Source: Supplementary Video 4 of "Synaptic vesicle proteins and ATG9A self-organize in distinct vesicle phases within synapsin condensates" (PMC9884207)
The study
The authors express synaptic vesicle proteins in COS7 fibroblasts, which do not normally make them, to study how vesicles cluster and how traffic of the autophagy membrane protein ATG9A relates to that of synaptic vesicle proteins. Earlier work showed that synaptophysin (a vesicle membrane protein) and synapsin (a protein that binds vesicles) together produce clusters of small vesicles in these cells.

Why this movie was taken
To test the physical nature of the structures in cells expressing three proteins: ATG9A-EGFP (green), mCherry-synapsin 1a (red) and untagged synaptophysin, which is not visible here. Yellow means green and red overlap. The live cell is exposed to 3% 1,6-hexanediol, an alcohol used to probe liquid-like assemblies, then returned to plain imaging buffer; the label "+ Washout" marks this. Single panel, spinning disk confocal. The printed clock (min:sec) runs from 00:00 to 33:10; frames were taken every 5 s unless stated otherwise. Scale bar 10 µm.

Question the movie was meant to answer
How, if at all, do the ATG9A and synapsin signals change during 1,6-hexanediol exposure and after its removal?

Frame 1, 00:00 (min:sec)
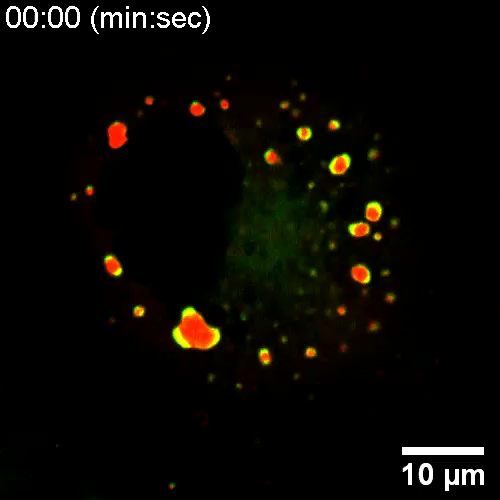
This COS7 fibroblast has been given parts of a presynaptic vesicle cluster. Synaptophysin helps generate small vesicles, and synapsin 1a, a cytosolic protein with a long disordered region, binds vesicles and one another through many weak contacts. Earlier work showed that synapsin alone stays diffuse, whereas the pair gathers vesicles into fluid clusters (PMC7801664). ATG9A is a multispanning membrane protein, so its EGFP signal reports membrane, probably small trafficking vesicles, whereas mCherry-synapsin can exchange between clusters and cytosol.

At the start, the cell holds many compact clusters around the unlabelled nucleus and through the cytoplasm, with little synapsin outside them, so most of it appears condensed. Most clusters are not uniformly mixed: synapsin dominates the cores, while ATG9A is concentrated in caps or rims that also contain synapsin. The largest, beside the nucleus, carries three such caps. Along much of the nucleus's far side, however, the clusters are nearly pure synapsin, with well under half the ATG9A-to-synapsin signal found in most other clusters. This suggests that ATG9A vesicles form a distinct subphase bound by the same synapsin, with unseen synaptophysin vesicles probably filling the cores, and that they are unevenly supplied across the cell. The diffuse ATG9A beside the nucleus is probably its Golgi and endosomal pool.

Hexanediol weakens many of the contacts that hold liquid-like assemblies together. Dispersal would favour a condensate, and re-formation after washout would show reversibility; membrane-enclosed organelles or solid aggregates should be more resistant, although hexanediol is not perfectly selective.

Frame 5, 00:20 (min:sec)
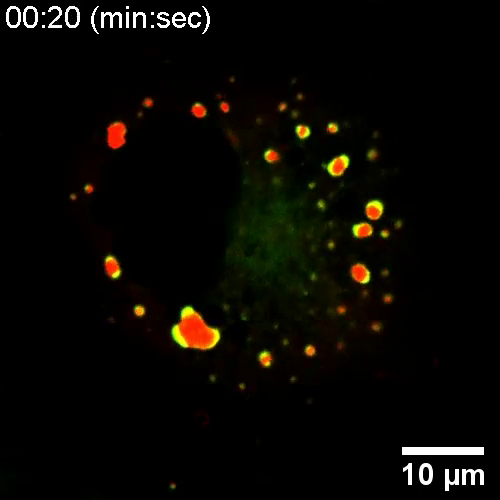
The condensed state holds through these 20 s: synapsin and ATG9A stay in the clusters, the cytosol gains no clear synapsin haze, and the diffuse ATG9A pool beside the nucleus is unchanged. The frames do not mark when hexanediol reaches the cell, so this may be a pre-exposure baseline or the first seconds before enough alcohol has entered. It is not yet evidence of resistance.

The clusters shift by a fraction of a micrometre, and a small one near the paired clusters on the side away from the nucleus moves about 1 µm, probably through cytoplasmic jostling or brief transport. ATG9A caps travel with their synapsin-rich cores, so the two regions are physically attached. The large perinuclear cluster also keeps its three caps, meaning that the phases do not visibly mix on this timescale. Stable caps fit either two immiscible liquid phases or a more solid arrangement, so the alcohol's effect is still needed to distinguish them.

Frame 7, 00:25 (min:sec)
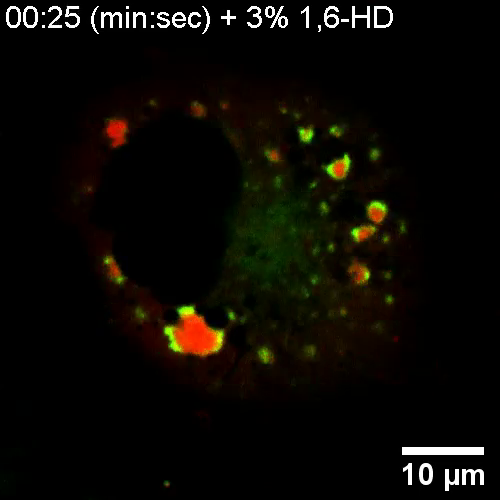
Synapsin is leaving the clusters within one 5-s interval of the hexanediol label appearing, so the preceding frames were the pre-exposure baseline. Small clusters lose most of their synapsin, and a faint synapsin haze fills the cytosol around the nucleus, as expected if weak contacts fail and free protein diffuses away. The largest perinuclear cluster keeps a bright core, probably because its lower surface-to-volume ratio slows escape, although display saturation could hide partial loss.

ATG9A stays behind: caps that contained both proteins are now mainly ATG9A, and many small clusters persist as ATG9A puncta. This shows that synapsin can leave before the ATG9A membranes scatter, perhaps because vesicles diffuse more slowly or are held by other contacts. Smooth caps have become ragged or angular, suggesting that surface tension is falling and the vesicle phase is loosening. Rapid synapsin loss favours a dynamic condensate over a solid aggregate; whether ATG9A also disperses remains open.

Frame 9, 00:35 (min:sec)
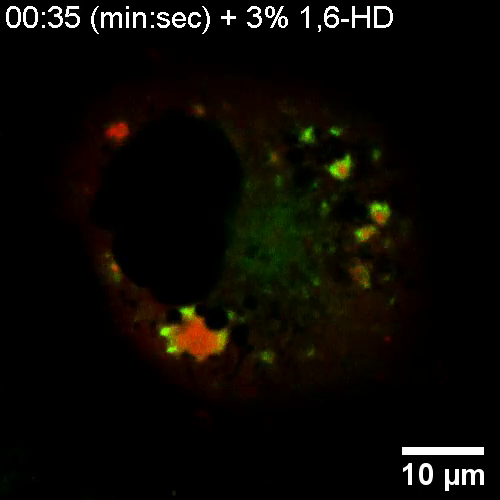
ATG9A membranes are now dispersing too, so hexanediol loosens the vesicle phase itself as well as releasing synapsin. Over these 10 s many of the smallest ATG9A puncta fade or disappear, and one mid-sized cluster at the far side of the cytoplasm loses its distinct cap, becoming a dim, ragged patch in which both proteins overlap. Focus drift could remove individual puncta, but the larger clusters stay in view while losing synapsin in the same way.

Size still sets the pace. Synapsin cores in the paired clusters shrink and dim, while the largest perinuclear cluster fades throughout its core yet spreads slightly, pushing its ATG9A caps outward. Its core also shows relatively more ATG9A against synapsin, probably because synapsin loss unmasks weak ATG9A signal or because vesicles begin mixing as the boundary weakens. ATG9A caps on the larger clusters persist, so they dissolve more slowly. The diffuse perinuclear ATG9A remains, as expected of Golgi or endosomal membrane.

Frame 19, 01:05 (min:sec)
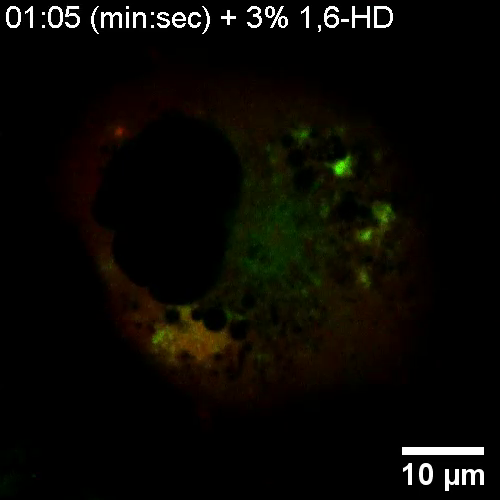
The two vesicle phases are losing their separation as synapsin keeps draining away. In the largest perinuclear cluster the synapsin core dims steadily, and by about 00:50 its ATG9A caps are blurring into it. It ends as a broad, dim patch containing both proteins, with one weak ATG9A-rich remnant at its edge. That supports mixing over simple unmasking: once hexanediol weakens the contacts that kept like vesicles together, synaptophysin and ATG9A vesicles probably intermingle before scattering. The patch's slow spread suggests that vesicles are held by crowding or residual tethers, while soluble synapsin escapes faster.

In the smaller peripheral clusters the synapsin cores vanish, leaving irregular ATG9A patches. Most of these fade, but one stays compact and bright even as the big cluster's caps dissolve, so size alone does not set how long ATG9A persists. The synapsin-rich cluster across the nucleus shrinks to a faint spot. Diffuse perinuclear ATG9A is largely unchanged, arguing against general bleaching or focus loss.

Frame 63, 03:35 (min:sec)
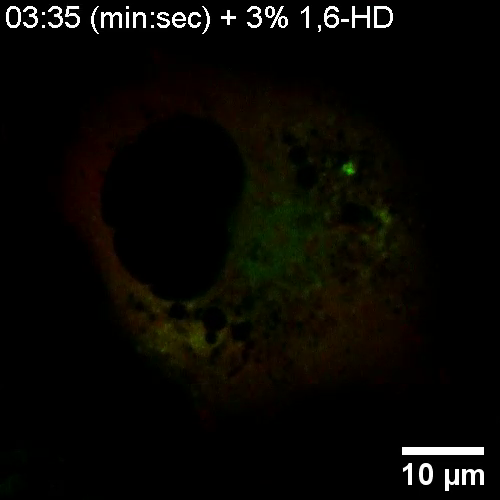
Hexanediol has now taken the clusters close to full dispersal, with most of the change over by about 02:20 and only slow fading afterwards. The largest perinuclear cluster loses its last ATG9A-rich remnant by about 01:55. Its remaining patch shifts from synapsin-dominated to nearly balanced as synapsin drains, then thins out between dark, round organelles that exclude both proteins, probably lipid droplets or vacuoles. The synapsin spot across the nucleus vanishes. This slow tail fits vesicles diffusing through crowded cytoplasm after soluble synapsin has escaped.

Synapsin haze now fills cytoplasm on both sides of the nucleus. ATG9A haze rises on the side holding the perinuclear ATG9A pool but hardly at all across the nucleus, where the original clusters carried little ATG9A. Scattered ATG9A vesicles have therefore probably stayed fairly local, though some dimming may be bleaching.

Most peripheral ATG9A patches fade to faint wisps, but the brightest shrinks to a compact punctum with little synapsin and then persists. It may be a membrane-bound organelle, such as an endosome, or a more solid vesicle aggregate. The diffuse perinuclear ATG9A also endures, supporting its identity as conventional membrane.

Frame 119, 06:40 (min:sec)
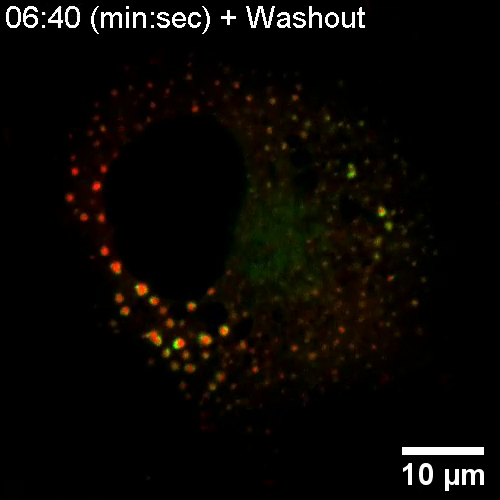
Removing hexanediol lets synapsin and ATG9A vesicles condense again, so dispersal was reversible and their weak contacts recover. The cell stays dispersed through the last exposed frame at 04:30; in the first washout frame, 5 s later by the clock, tiny clusters are already present across the cytoplasm, and they brighten and grow as the haze across the nucleus clears. Growth slows after about 05:35. Widespread nucleation explains why many small clusters replace the few large ones; neighbours beside the nucleus appear to merge around 05:35–05:45, as liquids would.

Near the former large cluster, the first puncta are mostly mixed; by 05:35–06:10 many have synapsin-rich cores with ATG9A rims or caps. The two phases therefore probably re-sort inside each droplet by local affinities. The broader layout, however, resembles the start: clusters across the nucleus are again synapsin-rich with little ATG9A, so vesicles of each kind probably re-condense close to where they were released.

The resistant ATG9A punctum becomes lobed and roughly doubles its synapsin signal, so it is more likely residual vesicle phase than an unrelated organelle. Perinuclear ATG9A remains diffuse.

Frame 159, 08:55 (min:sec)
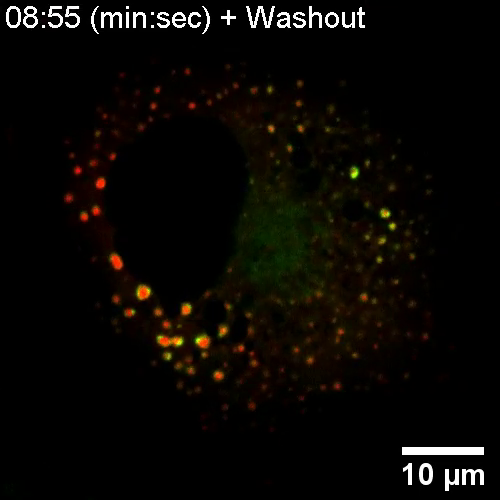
The re-formed condensates are now coarsening, with growth shifting from nucleation to coalescence. Along the nuclear edge, a large cluster and its small neighbour touch by about 07:25, share one oval body by 07:45 and are nearly round by 08:30–08:55. Farther along that edge, two synapsin-rich clusters join around 08:10 but remain elongated 45 s later. Fusion followed by rounding is liquid behaviour driven by surface tension; taking tens of seconds or more suggests a viscous, vesicle-packed material.

Fusion also respects the subphases: synapsin cores join into one core, while ATG9A stays at the rim as patches rather than mixing in. This strengthens the idea that ATG9A vesicles re-sort by affinity. Another pair is now touching, with ATG9A-rich material at their contact, but has not visibly merged.

Elsewhere, fine puncta and haze thin as fewer, brighter clusters remain, probably through unresolved fusions or ripening, although some may leave focus. The lobed ATG9A-rich cluster compacts into a smoother body, consistent with regained fluidity.

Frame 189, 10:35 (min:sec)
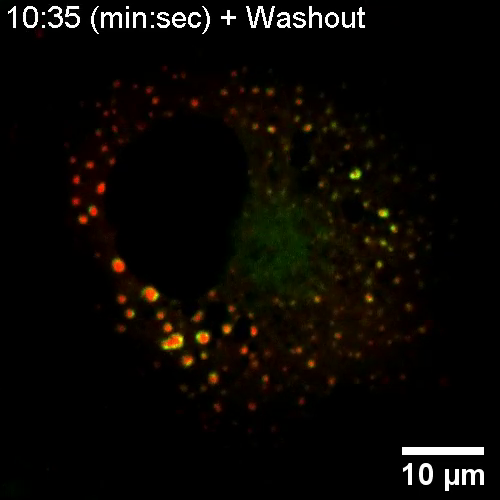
Coalescence continues, and ATG9A material is again moved aside as synapsin phases join. In the touching pair, a little ATG9A-rich material still marks the contact at 09:00, but the synapsin cores are continuous by 09:05 and form one smooth band by 09:15–09:25, with ATG9A left around the outside. A small neighbour then joins synapsin first at 09:35, its ATG9A-rich side trailing outward; by 09:50 that ATG9A has added to the rim instead of blending into the core. This fits ATG9A vesicles preferring one another, or the interface, over the synaptophysin-synapsin interior.

Shape relaxes more slowly. This body is still oblong at 10:35, over a minute after its cores joined, whereas a smaller pair beside it touches around 09:45 and is nearly round by 10:15. The synapsin-rich cluster that fused earlier along the nuclear edge has also rounded. Larger size, the later addition and perhaps a stiffer ATG9A shell could explain the delay.

One cluster below the nucleus fades without an evident partner, probably leaving focus. The resistant ATG9A-rich cluster is lobed again, so its earlier smoothing was not lasting evidence of regained fluidity. Perinuclear ATG9A is unchanged.

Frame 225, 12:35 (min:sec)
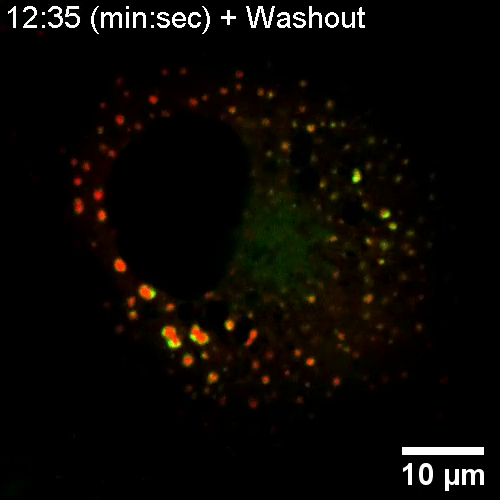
The condensates keep coarsening, and their shape is now set by how quickly new partners arrive relative to how quickly they relax. The oblong body below the nucleus is nearly round by 10:55, so its ATG9A rim delayed rounding without preventing it, unless the body simply turned end-on. It then joins a small synapsin-rich neighbour by 11:15 and is still elongated at 12:35, again suggesting a viscous material.

Beside it, another cluster meets a smaller one around 11:55 with ATG9A material at the junction. Their synapsin cores look continuous by 12:15, with ATG9A left along the outside, repeating the earlier order of events. Two more synapsin-rich pairs form elongated bodies by 12:35, one across the nucleus, so fusion does not require a prominent ATG9A rim.

On the large cluster at the nuclear edge, ATG9A gathers from a broad rim toward a cap at one pole, resembling the starting layout. ATG9A vesicles are probably coalescing into a phase that only partly wets the core.

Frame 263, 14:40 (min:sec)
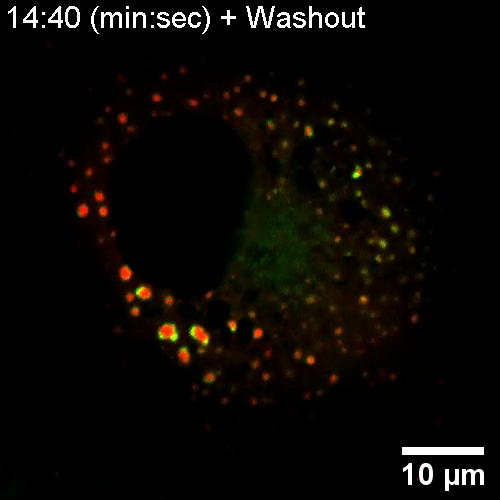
The condensates are now mainly relaxing the shapes left by earlier fusions and sharpening their internal sorting, with few clear new fusions. Synapsin-rich bodies relax fastest: the fused pair across the nucleus is compact by 12:55, and the thin body between the dark organelles shortens into a near-round droplet by about 13:35. Of the two large ATG9A-rimmed bodies, one turns from a dumbbell into an oval by 13:15 and has a nearly round synapsin core by 14:40, while its partner stays oblong. This again fits surface tension acting on viscous material, perhaps slowed by greater size or a stiff ATG9A shell.

ATG9A is also gathering at one corner of the rounded body. On the large cluster at the nuclear edge, its cap shifts around the core, so it either slides or turns with the whole droplet. A small, formerly mixed cluster beside the dark organelles now shows a synapsin core with an ATG9A cap, and the resistant ATG9A-rich cluster has a synapsin-rich lobe, so sorting probably also occurs in small bodies.

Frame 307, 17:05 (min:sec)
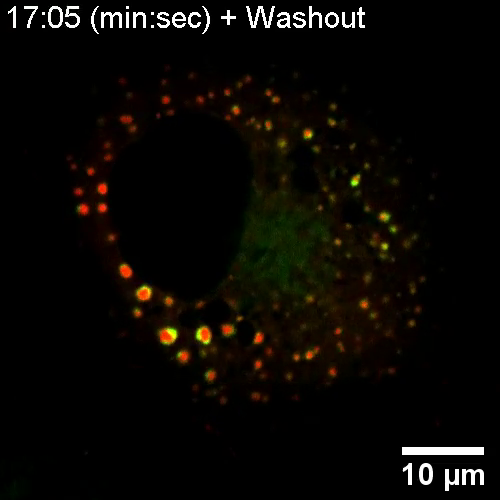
Condensates are still fusing when they meet, and the new fusion shows synapsin material rounding up within tens of seconds. A synapsin-rich neighbour beside the capped cluster at the nuclear edge is still separate at 15:05. By 15:30 the two share one elongated core with ATG9A along its outer side, and the body is compact by 15:55 and round by 16:45. ATG9A now encircles this core, so the pole cap noted earlier was not a lasting endpoint; ATG9A has either re-spread over the surface or the droplet has turned.

The larger body below it shows the opposite trend. Its separate ATG9A patches gather by 15:30 into one thick crescent facing its partner, which shifts around the core by 17:05. This resembles partial wetting between two vesicle phases that do not mix. Its oblong partner rounds by 15:30, then lengthens slightly, keeping an uneven ATG9A shell.

Synapsin-rich droplets across the nucleus lie close together without fusing, so encounters probably limit coarsening there.

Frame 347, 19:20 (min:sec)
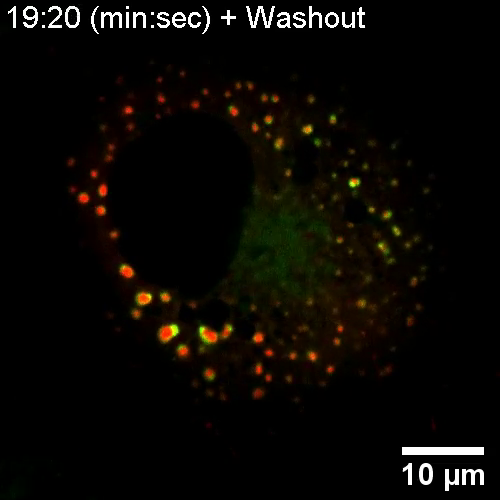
The ATG9A and synapsin phases are now separating more fully within existing droplets, with no clear large fusion. On the capped body below the nucleus, the ATG9A crescent stays on one side and by 19:20 bulges outward as a distinct lobe. The shell around its partner breaks into shifting patches, leaving by 19:20 a thick cap at one end and only a thin rim elsewhere. On the nuclear-edge droplet, the ring seen after fusion has also become weighted toward one pole, so that ring was probably a transient stage or an end-on view. All three fit ATG9A vesicles coalescing into a phase that only partly wets the synapsin core, although droplet rotation could account for some shifts in cap position.

A smaller neighbour between the dark organelles moves close to the partner around 18:35 and stretches, with ATG9A at its far end. Their cores have not joined by 19:20, so proximity alone does not ensure rapid fusion; an ATG9A layer or confinement by the organelles may delay it. Synapsin-rich droplets across the nucleus jostle but remain separate.

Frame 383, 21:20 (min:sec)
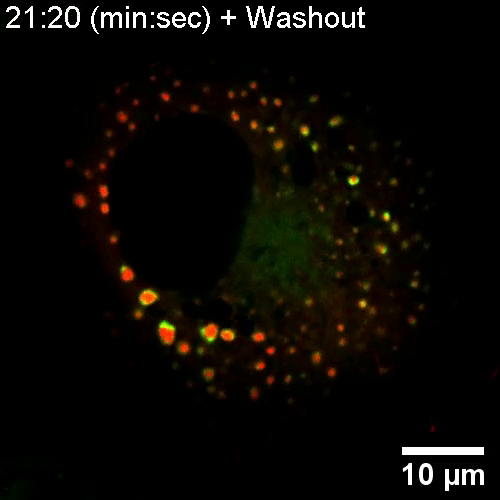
Condensates are still fluid enough to fuse more than 16 minutes after washout began. A small mixed neighbour drifts toward the ATG9A-rimmed droplet at the nuclear edge and connects to it by 20:25–20:30 through a narrow neck that is rich in ATG9A. The neck lasts until about 20:55, then the two merge by 21:10 into one body with a slight point at the join, still visible at 21:20. Here ATG9A material makes the first bridge, and the synapsin cores join only after it gives way; completion about 40 s after contact fits viscous liquid behaviour.

The ATG9A phase also deforms without dissolving. On the capped body below the nucleus, its lobe flattens into a crescent, juts out raggedly around 20:20–20:40, then retracts into a smooth cap by 21:20. Surface tension probably restores the shape after a cytoskeletal or organelle tug, although a small ATG9A cluster could have joined.

On the partner, the thick end cap breaks up into a rim and then separate patches as the core rounds, so it was not a lasting step toward fuller separation. Its stretched neighbour also rounds up and stays close, but their cores remain separate, so proximity still does not guarantee fusion.

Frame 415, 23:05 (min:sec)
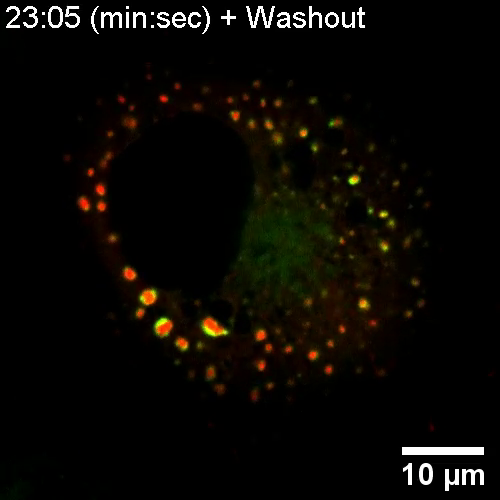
The long-delayed fusion below the nucleus now happens, so closeness was holding two fluid bodies apart only temporarily. The ATG9A-rimmed partner and its stretched neighbour touch by 21:40–21:45, through faces that carry little ATG9A, their thicker ATG9A lying on the outer sides. By 22:15–22:35 the neighbour's synapsin drains into the larger core, and by 23:05 the two share one slanted, elongated core. ATG9A is displaced to one flank as a thick crescent, tapering to a point where the neighbour was. Making contact was therefore probably the slow step, rather than thinning an ATG9A layer; core joining then took under a minute. The persistent taper suggests that the ATG9A phase relaxes more slowly, or is pinned by the adjacent dark organelles.

On the capped body, the core becomes more compact, and by 23:05 ATG9A flanks it on two opposite sides, so the single cap has either spread around the core or been turned in view. The nuclear-edge droplet loses the point left by its last fusion and becomes round with an ATG9A rim, as surface tension predicts. Across the nucleus, two small synapsin-rich clusters touch by about 21:45 and share one body by 22:55, while the three larger droplets there draw closer but remain separate.

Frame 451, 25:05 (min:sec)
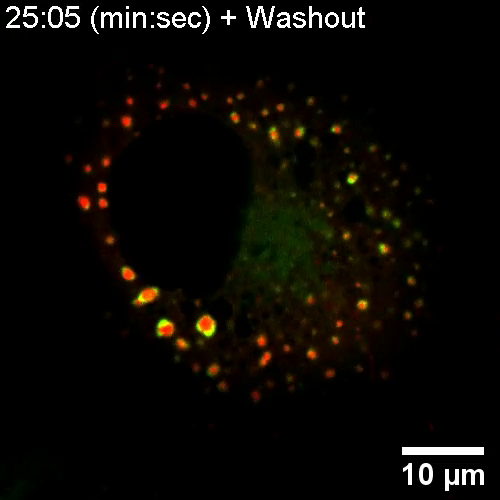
The condensates are still relaxing and fusing about 20 minutes into washout. In the body formed by the delayed fusion below the nucleus, the ATG9A-rich taper first stretches to a small bead containing synapsin at 23:25, then shortens and is absorbed by 24:25. The body is nearly round by 25:05, with ATG9A as a thick cap and thinner rim. The earlier taper was therefore probably a bridge to a small attached cluster, rather than simply slow ATG9A relaxation or pinning by the dark organelles.

The nuclear-edge droplet meets its small synapsin-rich neighbour by 24:45; by 25:05 they form one elongated body with a tapered end, so fusion has begun but rounding has not finished. Farther out, two synapsin-rich clusters join into an elongated pair. On the other side of the nucleus, two mixed clusters beside the ATG9A pool become one body with a synapsin core and ATG9A around it, so small condensates are probably sorting as they merge. Along the nuclear edge opposite that pool, two small synapsin-rich clusters join by 23:45 and are round by 24:05, about 20 s later; the closely spaced larger droplets beside them still do not fuse.

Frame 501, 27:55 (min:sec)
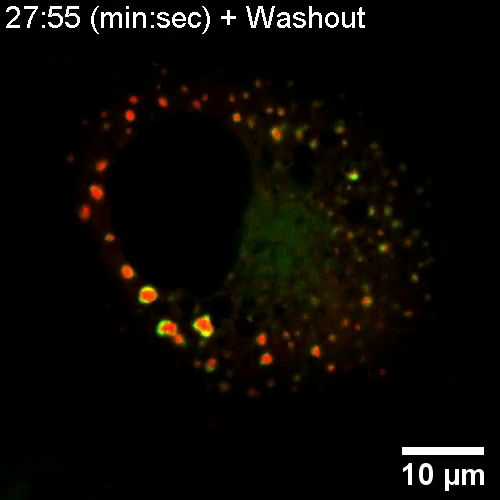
The larger synapsin-rich droplets across the nucleus now fuse as smaller ones beside them already had, so their long separation reflected too few close encounters rather than loss of fluidity. Two of them touch by 26:05, stay elongated through 26:55 and are compact by 27:25; a second pair farther along that edge also appears to become one body by 27:25. These droplets carry little ATG9A, again showing that fusion does not need an ATG9A rim. The nuclear-edge droplet loses its taper by about 26:30 and is round with an ATG9A rim by 27:55, while the farther synapsin-rich pair rounds by 26:05.

On the capped body, ATG9A is drawn into a lobe by 26:55, then settles as a crescent. By 27:55 a synapsin-rich neighbour touches the opposite, ATG9A-poor side; the exposed core may make joining easier. The partner beside the dark organelles stretches, with ATG9A at both ends, then becomes angular with ATG9A at its corners. No fusion explains this, so organelles or cytoskeleton are probably deforming it.

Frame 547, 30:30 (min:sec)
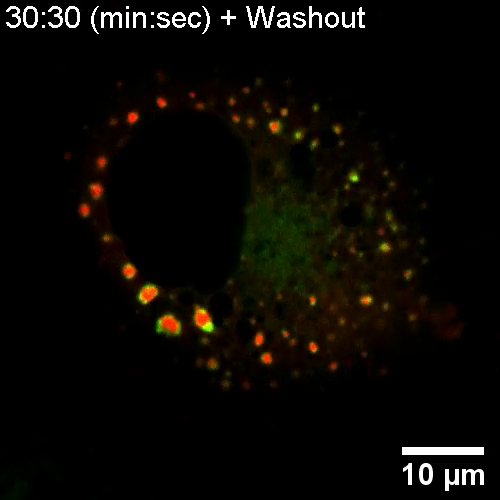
The condensates remain fluid late in washout. The synapsin-rich neighbour stays joined to the capped body's ATG9A-poor side through 28:45 and is absorbed by 29:10. The combined core is compact by 30:30, with ATG9A displaced to the flank opposite the join. At least 50 s of contact preceded absorption, so an exposed core did not make joining especially fast, weakening my earlier suggestion. Across the nucleus, two synapsin-rich clusters touch by 29:40 and form one compact body by 30:00.

On the partner, ATG9A from the corners gathers at one end by 28:45 and bulges as a distinct bead from 29:10 to 30:00. It remains a cap as the core elongates, again resembling partial wetting by an immiscible vesicle phase. The nuclear-edge droplet turns oval without a visible fusion, probably through rotation or deformation by neighbours.

At the cell edge, a faint lobe containing synapsin but little ATG9A appears by 29:40, probably a bleb filled with cytosol. This would mean some synapsin remains soluble.

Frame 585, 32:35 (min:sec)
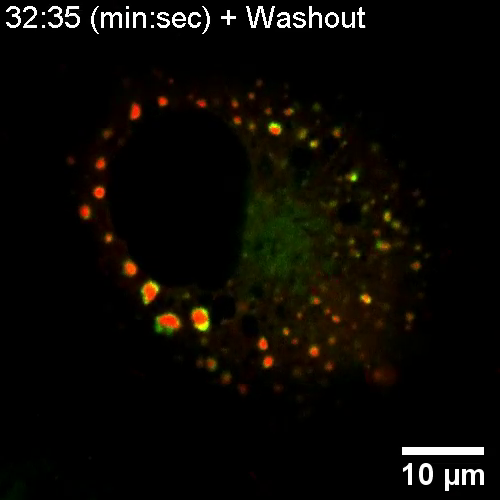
The condensates are now mostly reshaping and sorting, with no clear large fusion. On the partner beside the dark organelles, the ATG9A bead retracts by 30:50–31:10, and by 32:35 ATG9A forms a crescent on a compact synapsin core. The bead was therefore a temporary deformation, with surface tension probably pulling it back. On the capped body, the core flattens while ATG9A stays massed on one flank. A smaller cluster on the far side of the ATG9A pool also ends with a sharper ATG9A crescent, suggesting that partial wetting occurs at several sizes.

The nuclear-edge droplet rounds by 31:10, then lengthens from 31:50 with ATG9A at both ends and a tapered tip. No partner is evident, so cytoskeletal or organelle forces probably stretch it.

At the cell edge, the synapsin-containing lobe retracts within about 20 s and is gone by 31:40, just as another swells farther along. Such turnover supports cytosol-filled blebs, and hence a soluble synapsin pool. The nearby cytoplasm brightens in both signals at the same moment while the condensates persist, so the edge has probably thickened into focus rather than the droplets dissolving again.

